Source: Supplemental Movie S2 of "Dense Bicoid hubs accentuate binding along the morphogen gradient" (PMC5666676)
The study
The authors use lattice light-sheet microscopy to image single molecules of the transcription factor Bicoid in living early Drosophila melanogaster embryos and study how it interacts with DNA along the anteroposterior axis.

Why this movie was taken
It is an example of the 100 ms exposure recordings, chosen so that fast-moving molecules blur into the background. The fly line is yw; his2av-mrfp1; bcdE1, egfp-bcd, in which all Bicoid carries eGFP; the signal is Bicoid-eGFP (488 nm excitation, light sheet about 400 nm thick). Top left: current frame in grey. Top right: the same frame as a surface plot, with height and colour giving intensity. Bottom left and right: the same two displays for the maximum projection of all frames up to the current one. The printed clock runs from 0 to 89670 ms; frames were acquired every 105 ms. The plot's horizontal axes run to just over 8, probably µm (unlabelled). Position in the embryo and nuclear cycle are not stated.

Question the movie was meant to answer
Can individual Bicoid-eGFP molecules be detected in the living embryo, and how does their signal behave in space and time?

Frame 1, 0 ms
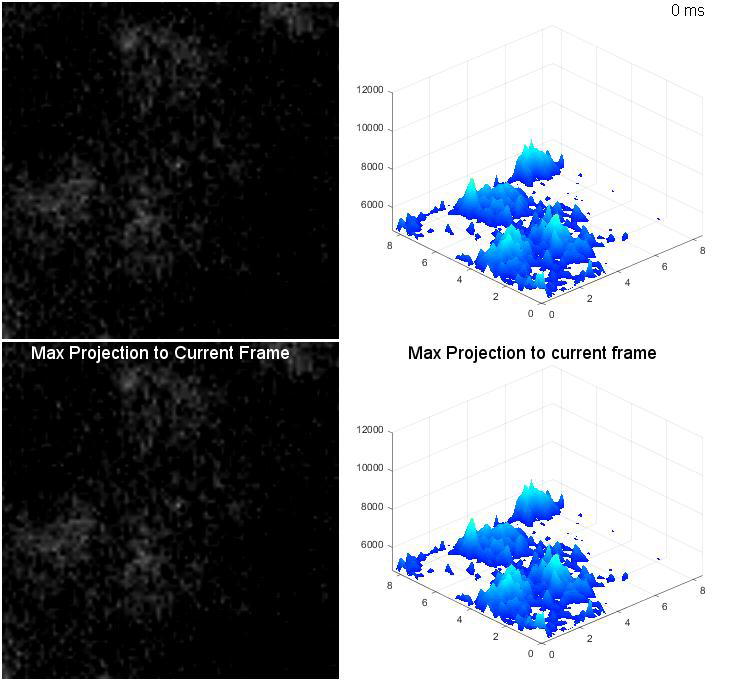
Bicoid is a homeodomain transcription factor made from maternal mRNA held at the anterior of the egg. In the syncytial embryo it spreads through shared cytoplasm, forming a gradient that falls toward the posterior, and nuclei import it. There it must find sites in target enhancers such as those of hunchback, and other work describes this as diffusion interrupted by brief binding. Because the bcdE1 background removes functional untagged Bicoid, the eGFP fusion carries the whole activity. The 100 ms exposure acts as a mobility filter: a molecule held on chromatin sends its photons to one spot, while a diffusing one spreads them over microns. The experiment asks whether individual held molecules stand out, where, and for how long.

At the start, most detected Bicoid seems mobile or unresolved, since the signal forms several broad, grainy patches with modest peaks, and only one or two faint points could be a held molecule. A single frame cannot separate these from noise. The uneven haze probably reflects Bicoid-richer regions, perhaps parts of nuclei beside poorer cytoplasm, but some could be autofluorescence, and the field is only about nucleus-sized with no histone signal shown to mark boundaries. The projection still matches the live frame because no history has accumulated.

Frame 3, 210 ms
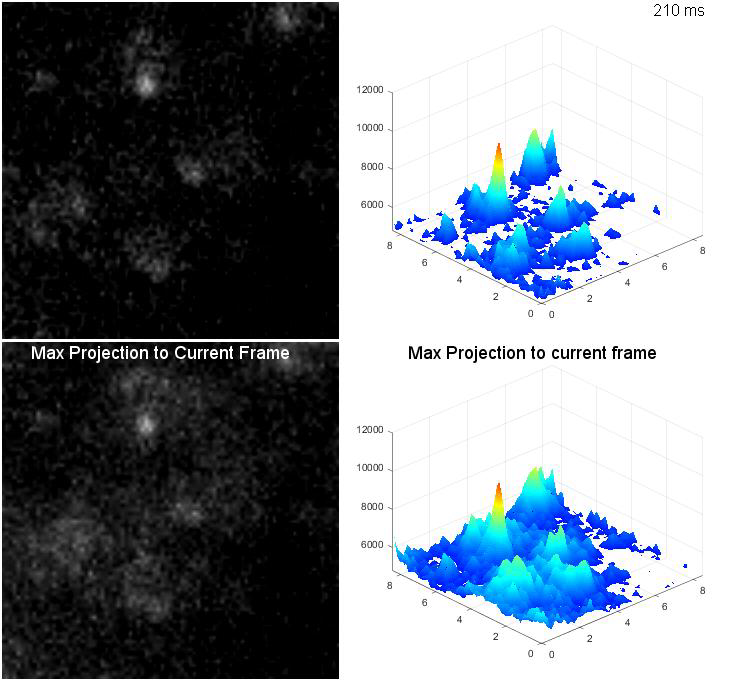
At least one Bicoid-eGFP molecule, or a small group, now seems to be held in place for much of an exposure. A compact spot rises well above the haze where nothing comparable stood at 0 ms, with a peak near 9,000 against about 7,000 for the earlier maxima. Weaker concentrations appear mid-field and at the far corner. Transient capture on chromatin is the likely cause, although a molecule moving into the thin sheet, eGFP blinking on or a small multi-molecule cluster would look similar. The live peak still sets the projection's maximum, so its duration is unknown.

The surrounding haze rearranged within 210 ms, and the projection fills in more evenly than either frame. This weakens my earlier reading of the patches as fixed regions: many are probably moving molecules smeared during exposure, plus noise. The side that stays dim may be Bicoid-poor, perhaps outside a nucleus, but without the histone signal that remains a guess.

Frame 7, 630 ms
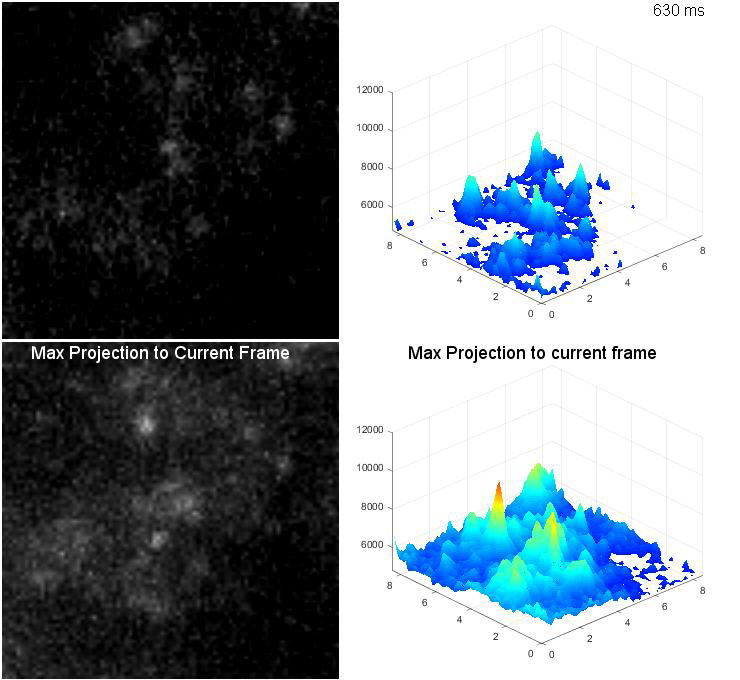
Bicoid-eGFP is being held only briefly here. The prominent molecule or small group at 210 ms is gone by 420 ms and has not returned at 630 ms, so the projection's tallest peak is now a record of a past event. The spot was absent at 0 ms, so its continuous visibility lasted under about 420 ms. Another compact spot has entered the projection below mid-field, yet no match stands out at 420 or 630 ms, so it probably shone for about one exposure. Rapid release from chromatin would explain both, but leaving the thin sheet, blinking or bleaching would look the same.

Several weaker spots appear elsewhere at 630 ms, so detections continue. Signal recurs near mid-field but shifts by roughly half a micron between sampled frames, which suggests different molecules or slow movement more than one fixed binding event. Most of the projection has filled in, while one corner stays dark, keeping a Bicoid-poor region plausible.

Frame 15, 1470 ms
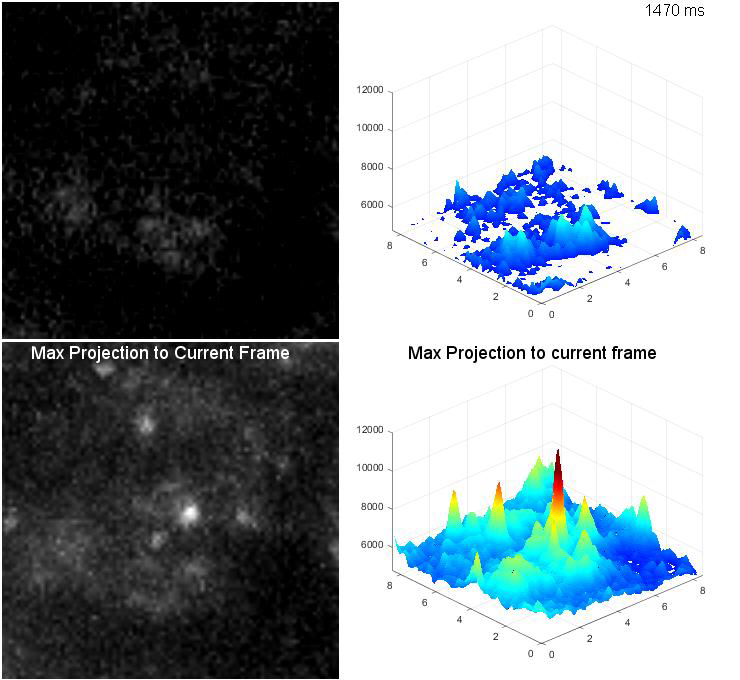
Bicoid-eGFP keeps being caught and lost within a fraction of a second, and this interval contains the strongest capture so far. Near mid-field, a compact spot reaches about 11,000 at 1260 ms, yet only haze remains there at 1470 ms. A weaker spot lay within roughly a quarter micron at 1050 ms, so the same molecule may have settled and then been held through most of an exposure; successive molecules visiting one neighbourhood would look similar. Its extra brightness could mean better focus or more than one molecule.

Other compact spots share that moment, including one beside it and one at the field's edge. The haze did not brighten comparably, so an illumination change is unlikely; chance overlap of independent events is enough to explain it.

Diffuse signal keeps returning to the lower-left and lower-middle areas, which partly revives the idea of Bicoid-richer regions, with mobile molecules exchanging inside them. The dim corner's filling in the projection may be mostly accumulated noise.

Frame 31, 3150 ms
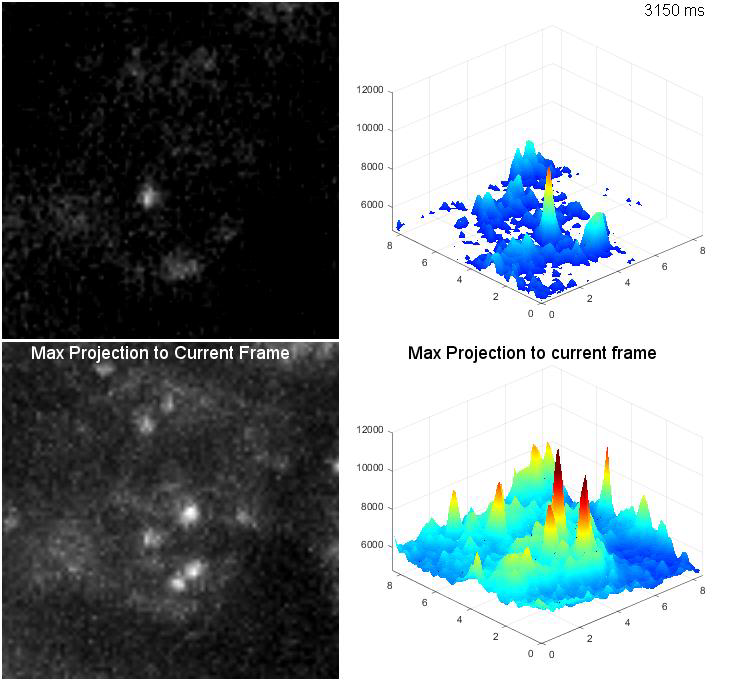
Bicoid-eGFP captures are starting to recur in neighbourhoods, although each remains brief. Below mid-field, a molecule or small group appears after 2100 ms. It is elongated at 2310 ms and gone by 2520 ms, while the projection records a taller peak than the live one, so it was probably visible in two successive exposures. By 2520 ms the projection has also gained a second spot about half a micron away, along the elongation. One molecule may have released, moved and been caught again within about 100 ms, but two nearby molecules would look the same.

At 3150 ms a compact spot stands near 9,000, within about a quarter micron of a weaker spot recorded before 1470 ms. With haze there in between, this is probably rebinding in one area, not continuous residence.

Such clustering could reflect accessible chromatin or locally concentrated Bicoid, but these few events could coincide by chance. The lower-right area has gained no strong captures, which supports a Bicoid-poor region more than the projection's gradual filling did.

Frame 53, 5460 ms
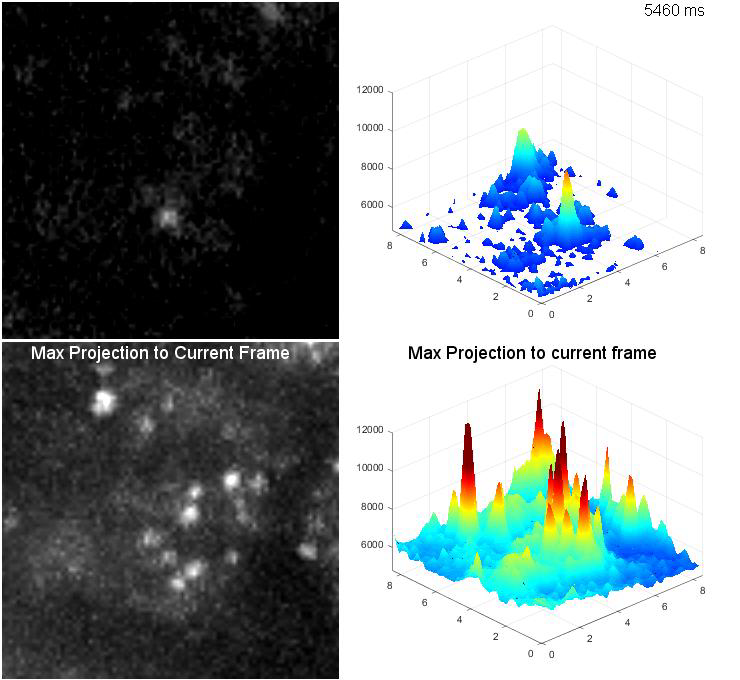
Bicoid-eGFP now shows its longest hold so far, about half a second. Far from the mid-field cluster, toward the upper left, a compact spot is absent at 3990 ms, stands at or above 10,000 at 4200 and 4410 ms, is still near 9,700 at 4620 ms and is gone by 4830 ms. It moved about a quarter micron between successive views and partly back again, then vanished within one 210 ms step. One molecule held on moving chromatin and then released, bleached or lost from the sheet would fit, but so would successive molecules or a slow multi-molecule cluster, and without histone signal it could lie outside a nucleus.

Most other captures stay brief. A spot half a micron from the strong 1260 ms capture is present at 3570 ms and gone by 3780 ms. Further mid-field captures, including the one at 5460 ms, strengthen the clustering, though chance is not excluded.

A strong spot at 4620 ms near the right edge, bordering the dim lower-right area, weakens my case for a sharply bounded Bicoid-poor region there.

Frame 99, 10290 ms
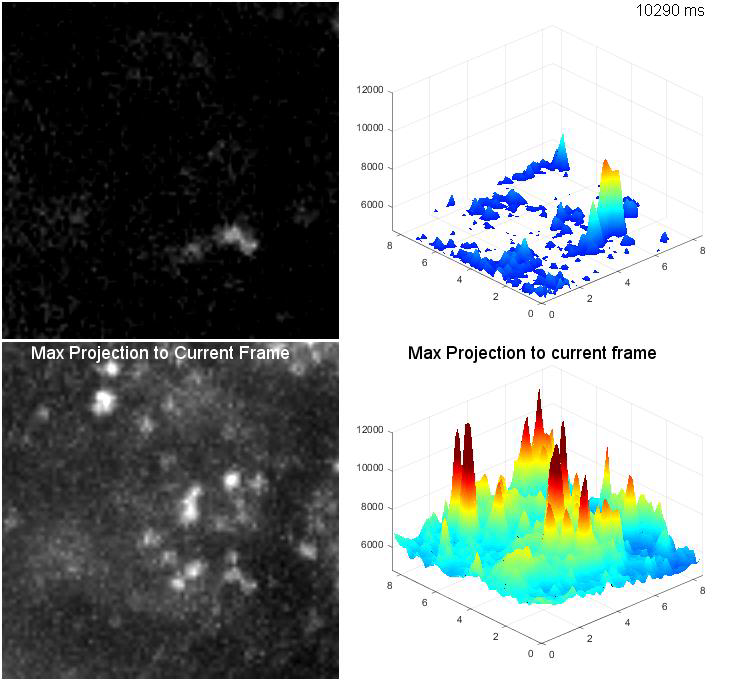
Bicoid-eGFP may here show a state between being held and diffusing freely. At 10290 ms, beside the mid-field cluster, the signal is a bent streak about 0.8 µm long with a fainter tail, peaking above 8,000. Only haze was there at 10080 ms and again at 10500 ms, so the whole event fits inside about 400 ms. A freely diffusing molecule should smear more widely, so one slowed molecule may have paused, slid or hopped during the exposure; two or three molecules caught side by side would look the same, and the brevity cannot separate them.

Most captures remain brief. The 5460 ms spot is gone by 6300 ms, when haze dominates. A strong spot at 7980 ms falls within about a quarter micron of an earlier mid-field capture, is still visible at about half its brightness at 8190 ms and is gone by 8400 ms, so this neighbourhood is probably being revisited. Between 6300 and 7140 ms, the projection also gained a bright peak about 0.8 µm from the longest hold, so repeated capture may not be limited to mid-field. The lower-right interior still lacks strong captures, although the streak approaches its border.

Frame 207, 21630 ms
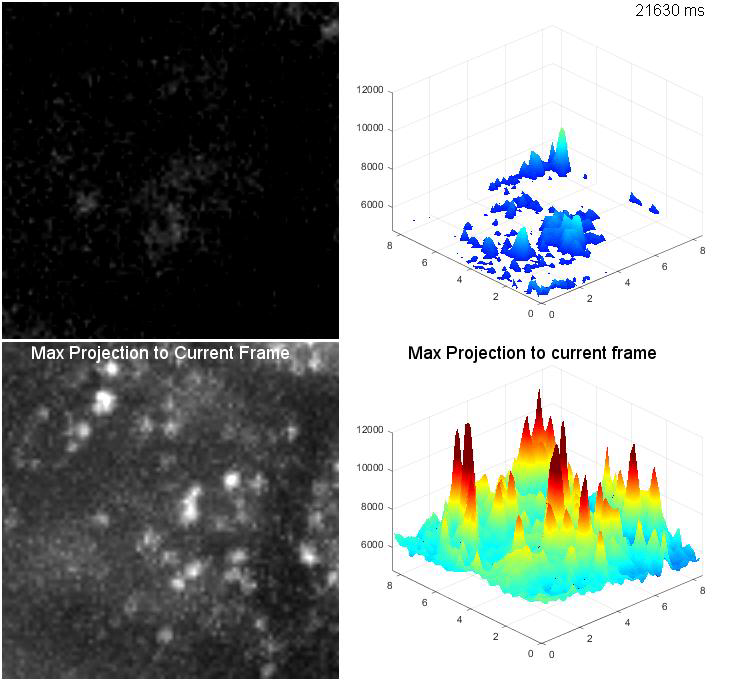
Most detectable Bicoid-eGFP looks mobile or unresolved in this interval, with brief captures breaking in between the moments sampled. The streak left nothing behind by 10500 ms, and later views show mainly shifting haze. At 21630 ms this includes a broad mid-field patch, too diffuse for one held molecule, and a compact spot at the upper-right corner.

Captures continue at roughly one strong spot a second. One lies about 0.8 µm from the longest hold (14280 ms), others scatter near the lower and right borders, and the 4620 ms site near the right edge lights up again at 19320 ms. That neighbourhood was probably revisited, so recurrence is not confined to mid-field.

Averaged over the recording so far, the haze fills a rounded area about 6 to 7 µm across, dropping sharply on its right into the dark strip and rising again at the right edge. I would therefore narrow my Bicoid-poor corner to this strip. A single nucleus that has imported Bicoid, with cytoplasm between it and a neighbour, fits the outline best; without histone signal it remains an inference.

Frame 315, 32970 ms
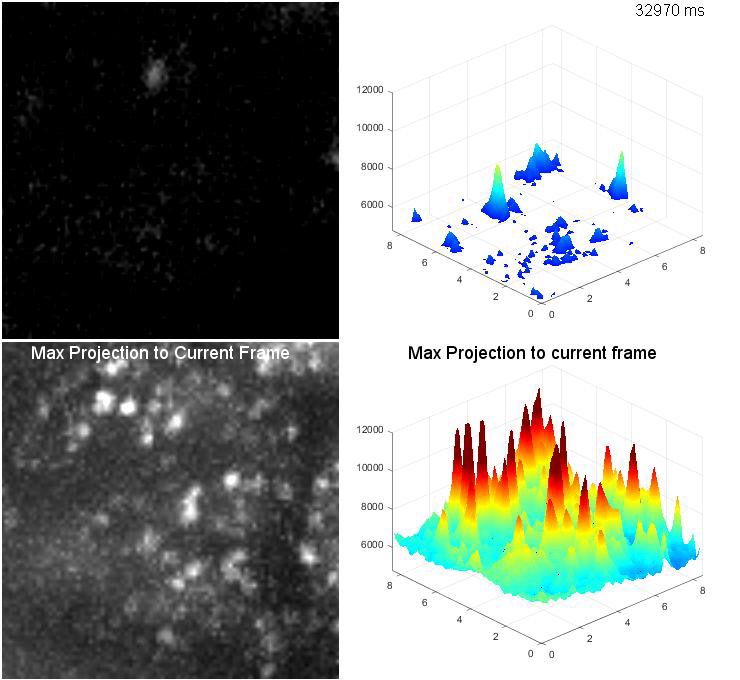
Bicoid-eGFP captures stay scattered while the mobile pool thins. Several of the brightest fall in the upper left: a spot at 22050 and 22260 ms with fainter signal on either side (about half a second in all), another roughly 0.8 µm from it at 24150 to 24360 ms, and a strong one about 0.6 µm from the longest hold at 26250 ms. A further upper-left site is lit at 32340 ms, empty at 32550 and 32760 ms, then lit again near 7,500 at 32970 ms, only about 0.15 µm away. Rebinding at one locus, or one blinking molecule, would both fit.

Captures in the middle of the field are as frequent, though: about five strong ones fall on each side, including one at 27510 ms within about 0.3 µm of the 3150 ms site. Apparent concentration in the upper left therefore says little about a preferred zone.

The diffuse signal has been falling steadily and by 32970 ms stands at roughly a third of its starting level above the display floor. Bleaching of the detectable pool is the likeliest cause, while fresh unbleached molecules keep supplying captures. A right-edge spot at 32970 ms and a modest projection peak near the lower-right corner lie beyond the dark strip, which itself remains empty.

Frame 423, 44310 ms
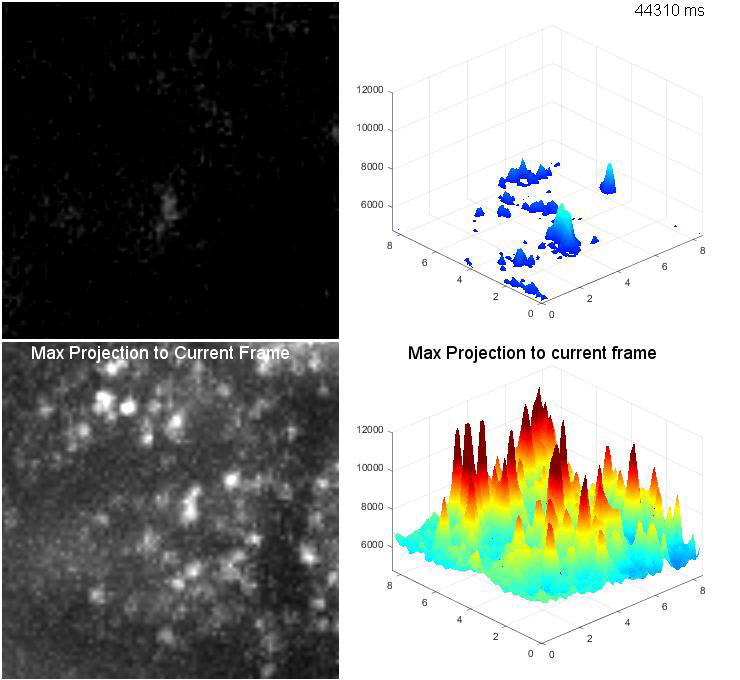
Bicoid-eGFP captures keep scattering across the field, at about 1.4 strong spots per second. The spot of 32970 ms is gone by 33180 ms, when another stands far to its left, and a third appears 0.6 µm from the first at 33390 ms. At 42420 ms a compact spot in the upper left lies within about half a micron of an earlier capture and is gone by 42630 ms.

The longest occupancy is in the lower left, a region that had mostly shown haze. A compact spot is present at 41580 and 41790 ms, weakens at 42000 ms, is brightest at 42210 ms and is gone by 42420 ms, all within about a third of a micron. One molecule held for some 0.6 s and dipping partly out of the sheet would fit; two successive molecules would too. Another strong capture beside the dark strip comes at 38220 ms.

Right of mid-field, an elongated patch at 40530 ms is followed by a more compact spot in nearly the same place at 42420 ms. At 44310 ms the main live signal is a weak mid-field patch about a micron long, more like slowed or several molecules than one firmly held. The upper-right corner brightens repeatedly and is set off from the rounded haze by a dark gap, so it may be the edge of another nucleus; out-of-focus or other bright material is not excluded.

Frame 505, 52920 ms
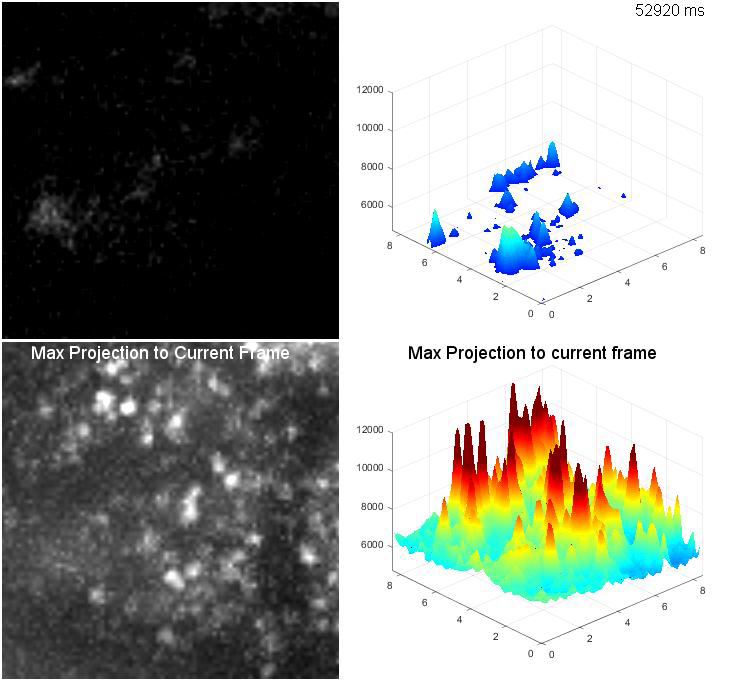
Bicoid-eGFP is mostly moving here, but its diffuse signal returns to preferred places and one molecule is held unusually long. Right of and above mid-field, a loose patch recurs at 48720, 49980, 51450 and 52920 ms, shifting by about half a micron, and at 50400 ms a strong compact capture appears beside it and fades by 50610 ms. Locally richer Bicoid that occasionally binds chromatin could explain both; repeated out-of-focus signal could produce the haze alone.

Below mid-field, a compact spot stays within about a tenth of a micron at 50610, 50820 and 51030 ms and is gone by 51240 ms. Holding for about half a second at an almost fixed position is what chromatin binding should look like, although successive molecules are not excluded.

At 52920 ms the strongest live signal is a patch over a micron wide at the left, near 7,000 and absent as a patch 210 ms earlier. Its breadth suggests several mobile molecules, not one held firmly. Such bursts sit on a haze that has stayed near 30% of its starting level, so they do not argue against bleaching.

Brief captures continue: a right-edge spot at 47040 ms, one beside the dark strip at 48720 ms that is gone by 49980 ms, and another at the top edge.

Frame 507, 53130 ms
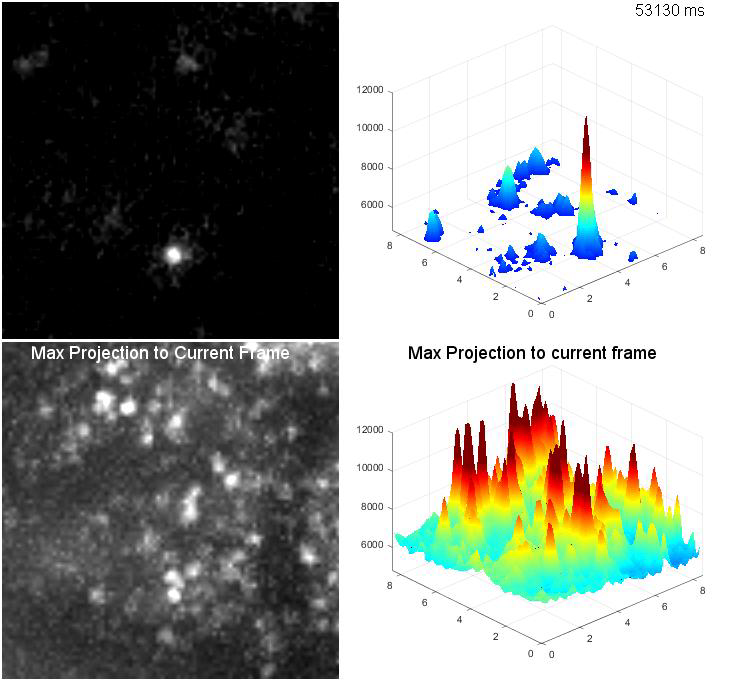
A Bicoid-eGFP molecule, or small group, has just been caught below mid-field, in one of the strongest captures in the sampled live frames. A compact spot stands above 11,000 where nothing showed 210 ms earlier, and the projection gains a distinct peak about 0.4 µm from an older capture. This supports repeated visits to that neighbourhood, at neighbouring sites more than one locus. The weak skirt around the spot could be motion before or after binding, nearby mobile Bicoid or out-of-focus light. Chromatin binding is likely, but entry into the sheet or a small cluster would look similar, and its duration is not yet known.

The broad left patch disperses in the same 210 ms, supporting mobile molecules there. A fainter patch now lies about 1.5 µm away, perhaps some of them having moved. Near the top, a weak patch stays in place and brightens, so Bicoid there may be slowing; the haze right of mid-field also persists.

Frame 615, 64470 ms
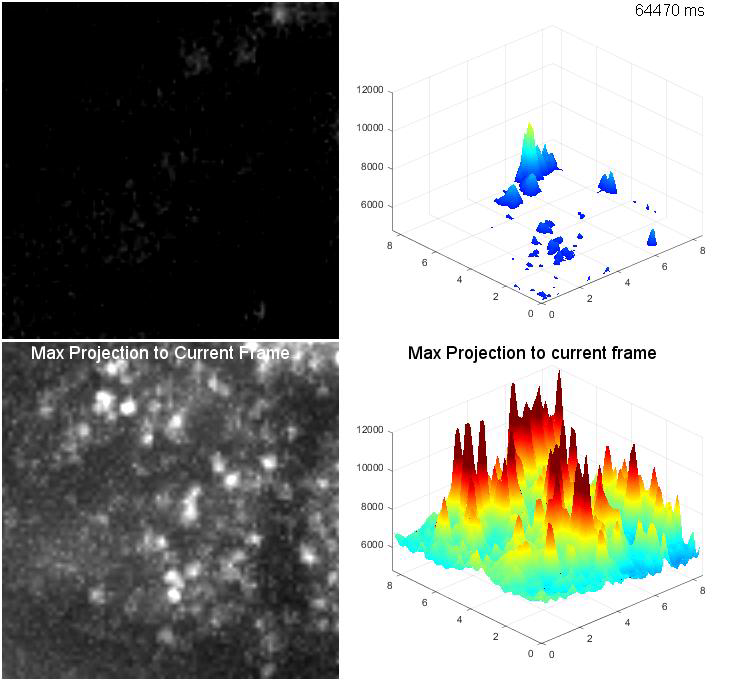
Bicoid-eGFP captures remain short and scattered. The strong spot below mid-field at 53130 ms is gone by 53340 ms, so that hold lasted under about 420 ms; release, bleaching or leaving the sheet would look alike. Strong spots then appear in the upper left, mid-field, at the right edge and in the upper-right corner in roughly equal numbers, so no neighbourhood dominates.

The tallest are in the corner. A compact peak reaches about 10,000 at 56910 ms, is taller still at 57120 ms in the same place and is gone by 57330 ms, so the corner does hold molecules and not only haze, though the field edge cuts the signal off. At 57120 ms another spot stands at the right edge. A strong capture at 59430 ms lies near the upper end of the dark strip, about a micron from the recurring haze.

At 62580 ms, a compact spot and a broader patch lie about 1.5 µm apart below mid-field, joined by faint signal: perhaps one moving molecule, or separate held and mobile ones. Both have gone by 62790 ms. By 64470 ms the central haze is down to about a sixth of its starting level, yet captures have not become rarer, so binding molecules are still being replenished as the mobile pool fades.

